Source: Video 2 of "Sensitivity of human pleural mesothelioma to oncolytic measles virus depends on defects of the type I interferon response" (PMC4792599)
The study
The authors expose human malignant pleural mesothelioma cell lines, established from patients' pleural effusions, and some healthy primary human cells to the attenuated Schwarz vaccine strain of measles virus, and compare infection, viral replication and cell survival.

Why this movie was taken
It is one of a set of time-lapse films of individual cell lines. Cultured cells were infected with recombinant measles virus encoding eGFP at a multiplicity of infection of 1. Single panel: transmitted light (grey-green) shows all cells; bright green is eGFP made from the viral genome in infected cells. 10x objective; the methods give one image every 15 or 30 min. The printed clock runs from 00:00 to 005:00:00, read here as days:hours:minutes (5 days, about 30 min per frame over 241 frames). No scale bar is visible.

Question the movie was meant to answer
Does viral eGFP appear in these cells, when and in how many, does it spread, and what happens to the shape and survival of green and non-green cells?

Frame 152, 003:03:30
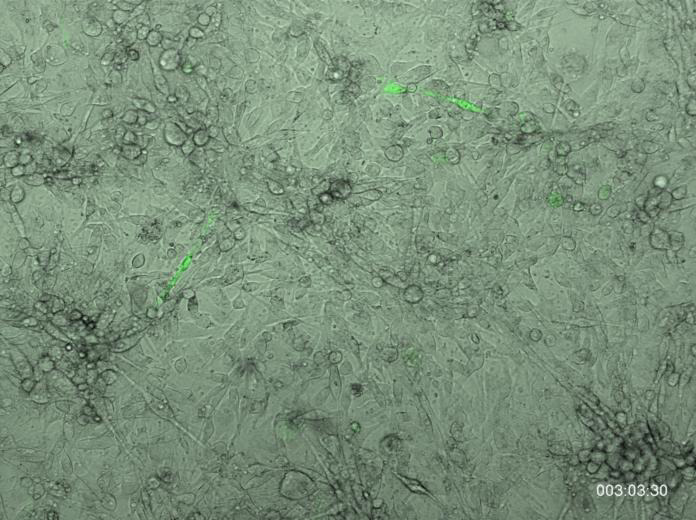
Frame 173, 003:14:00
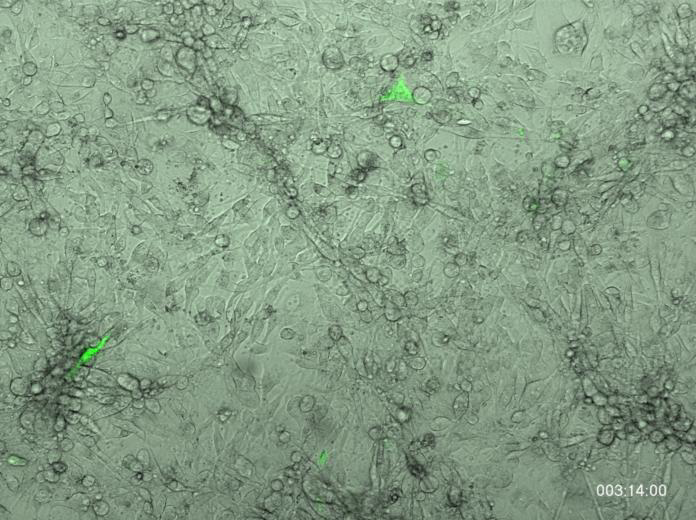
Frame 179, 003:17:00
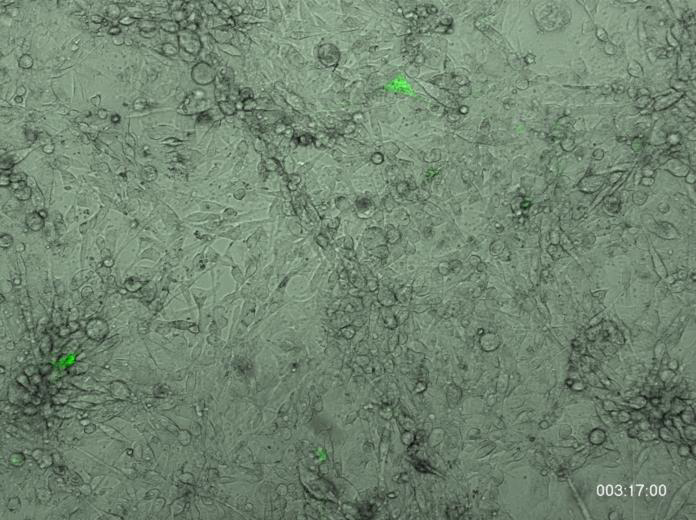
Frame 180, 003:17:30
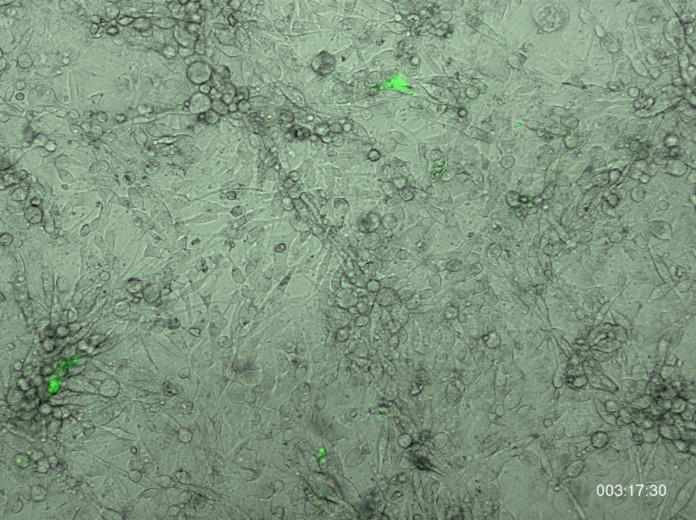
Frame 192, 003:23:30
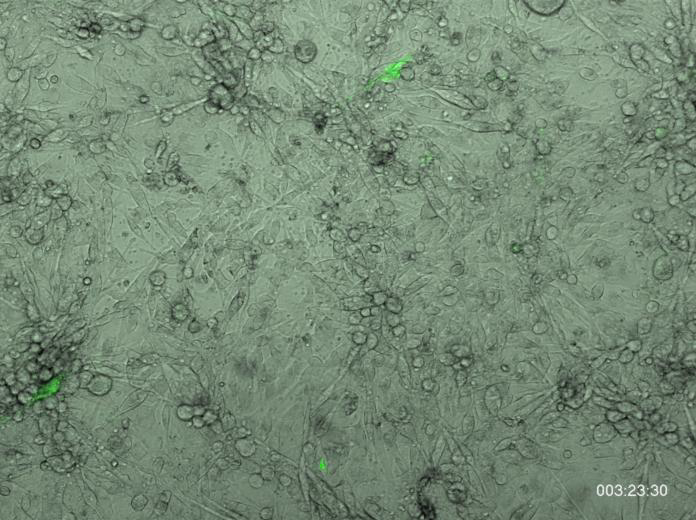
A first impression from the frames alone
Late eGFP-positive cells appear along the track of an earlier infected cell. The infected spindle moved from left of centre to the lower-left clump between about 72 and 90 h. In the later close-ups the tiny positive body, the triangular weak cell and the sister pair lie close to places the spindle occupied or bordered roughly one day earlier. A delay of that order is comparable to the 14 h or more needed for the first eGFP here. The notes looked for immediate ignition of neighbours and found none. Delayed contact transmission, seen only after the donor has moved on, would be missed by that test and would not form an expanding focus. The case is weak: there are few cells, hosts also move, and late positives appear at the right edge and upper left as well.

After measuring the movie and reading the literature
Late infected cells near an infected cell's path
In a tumour culture that resists measles virus, four cells or bodies turned green late near ground an earlier infected cell had crossed, but places holding uninfected cells in the same area had been about as near, so transmission is not shown.

The movie shows a dense, moving sheet of mesothelioma cells exposed to measles virus carrying eGFP. Few become green. One elongated spindle lights up around f124-130 and moves into the lower-left clump by about f170. Four later green events follow in that part of the field, so the spatial impression is real.

The events differ from the first description. The sister pair descends from one separate cell that was non-green through f186 and divided at f194-195: one infection, not two, and not inherited. The tiny body follows a faint flat cell seen in the same place from f180. The triangular cell was first seen about 55 px to the right and slid left.

Does contact history support transmission? Contact at a suitable delay was seen for none of four. The mother's centre came within 31 px of the spindle 11-14 h before her eGFP, on tentative tracking; her closest approach, 22 px, coincides with onset. The triangular cell and a speck appeared where the spindle had been 8-38 px away 24-36 h earlier, but green objects move a median 33.5 px in 14 h and those hosts could not be followed back.

The decisive comparison is with places holding negative cells in the same region. There the four ranks are 0.29, 0.60, 0.25 and 0.17 at lags of 10-30 h: none exceptional. Cells seen bordering the spindle did not visibly convert.

Results against my reading: whole-field ranks of 0.01 and 0.02 for two onsets; 4 of 11 onsets near the path, p = 0.012-0.042, or 5 of 12 with a faint disc, p = 0.002-0.0125, all post hoc; and optical-flow ranks of 0.06-0.07 for two of four hosts, from a method that misplaced the mother by about 60 px. The field-wide test gave p = 0.09 here; it detected clustering in s009 but missed it in s004 and s005, so a negative is weak.

The paper plots these videos only as field-mean fluorescence, flat for Meso52, and does not follow cells. Low CD46 and constitutive Mx1 in Meso52 would fit rare infection if the movie is that line. Restricted measles spread is known in airway epithelium.

I conclude sparse asynchronous infection. The late positives are seen; an excess along the track is not established and the cause is untested. Seeding by the spindle remains possible but is not supported. Deciding would need nuclear-labelled cells tracked throughout, with entry or fusion blocked after the inoculum.

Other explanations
1. Delayed contact transmission from the spindle (about 15%). For: triangular and speck birthplaces close to it 24-36 h earlier; mother 31 px away 11-14 h before onset. Against: no contact seen at a suitable lag in 0 of 4; region-matched ranks ordinary; visible neighbours not converted; a different lag needed for each.

2. Locally released virus or infected debris (about 10%). For: small green bodies nearby. Against: virus not visible; field-wide clustering p = 0.09 only.

3. Artefact for the whole set (about 5%): speck and out-of-focus disc are weak (disc 1-4 units). Against: the sister pair is clearly positive.

4. Inheritance from the spindle by division: rejected for the pair, whose mother was separate and non-green through f186.

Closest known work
PMC10580916 (opened, passages) is the nearest: measles spreads cell to cell for 3-5 days in airway epithelium and is then arrested; there as contiguous infectious centres, here as scattered cells.
PMC4792599 (source, opened): restricted replication in some mesothelioma lines, linked to interferon; no single-cell contact analysis.
PMC12510583 (opened, passages): review of virus-induced migrasomes left by migrating cells; names SARS-CoV-2, chikungunya, vaccinia and HSV-2; the passages returned did not mention measles.
Abstracts only: PMC6560165 (measles-infected dendritic cells more motile in an airway transmission model), PMC5671993 and PMC5094736 (timing of viral expression in single cells).
What is left as new: only the untested idea that a motile infected tumour cell seeds scattered later infections.

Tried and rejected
- Splices or drift: none.
- Mother tracked securely from about f173-176, tentatively to f163; triangular cell and speck not trackable before f210-213.
- Automated tracks: starts within 32 px of another track dropped as fragments, which also dropped the sister pair; added by hand. The edge/text artefact was removed.
- Whole-field random positions were too lenient a null; replaced by left-region cell-bearing points. These points are not segmented cells.
- Optical flow: reproduced the spindle within about 8 px over 12-23 frames but placed the mother about 60 px off over 20 frames, so its ranks are only indicative.
- Out-of-focus disc near (180,300) left out of the main list as too faint; counts with it are given.

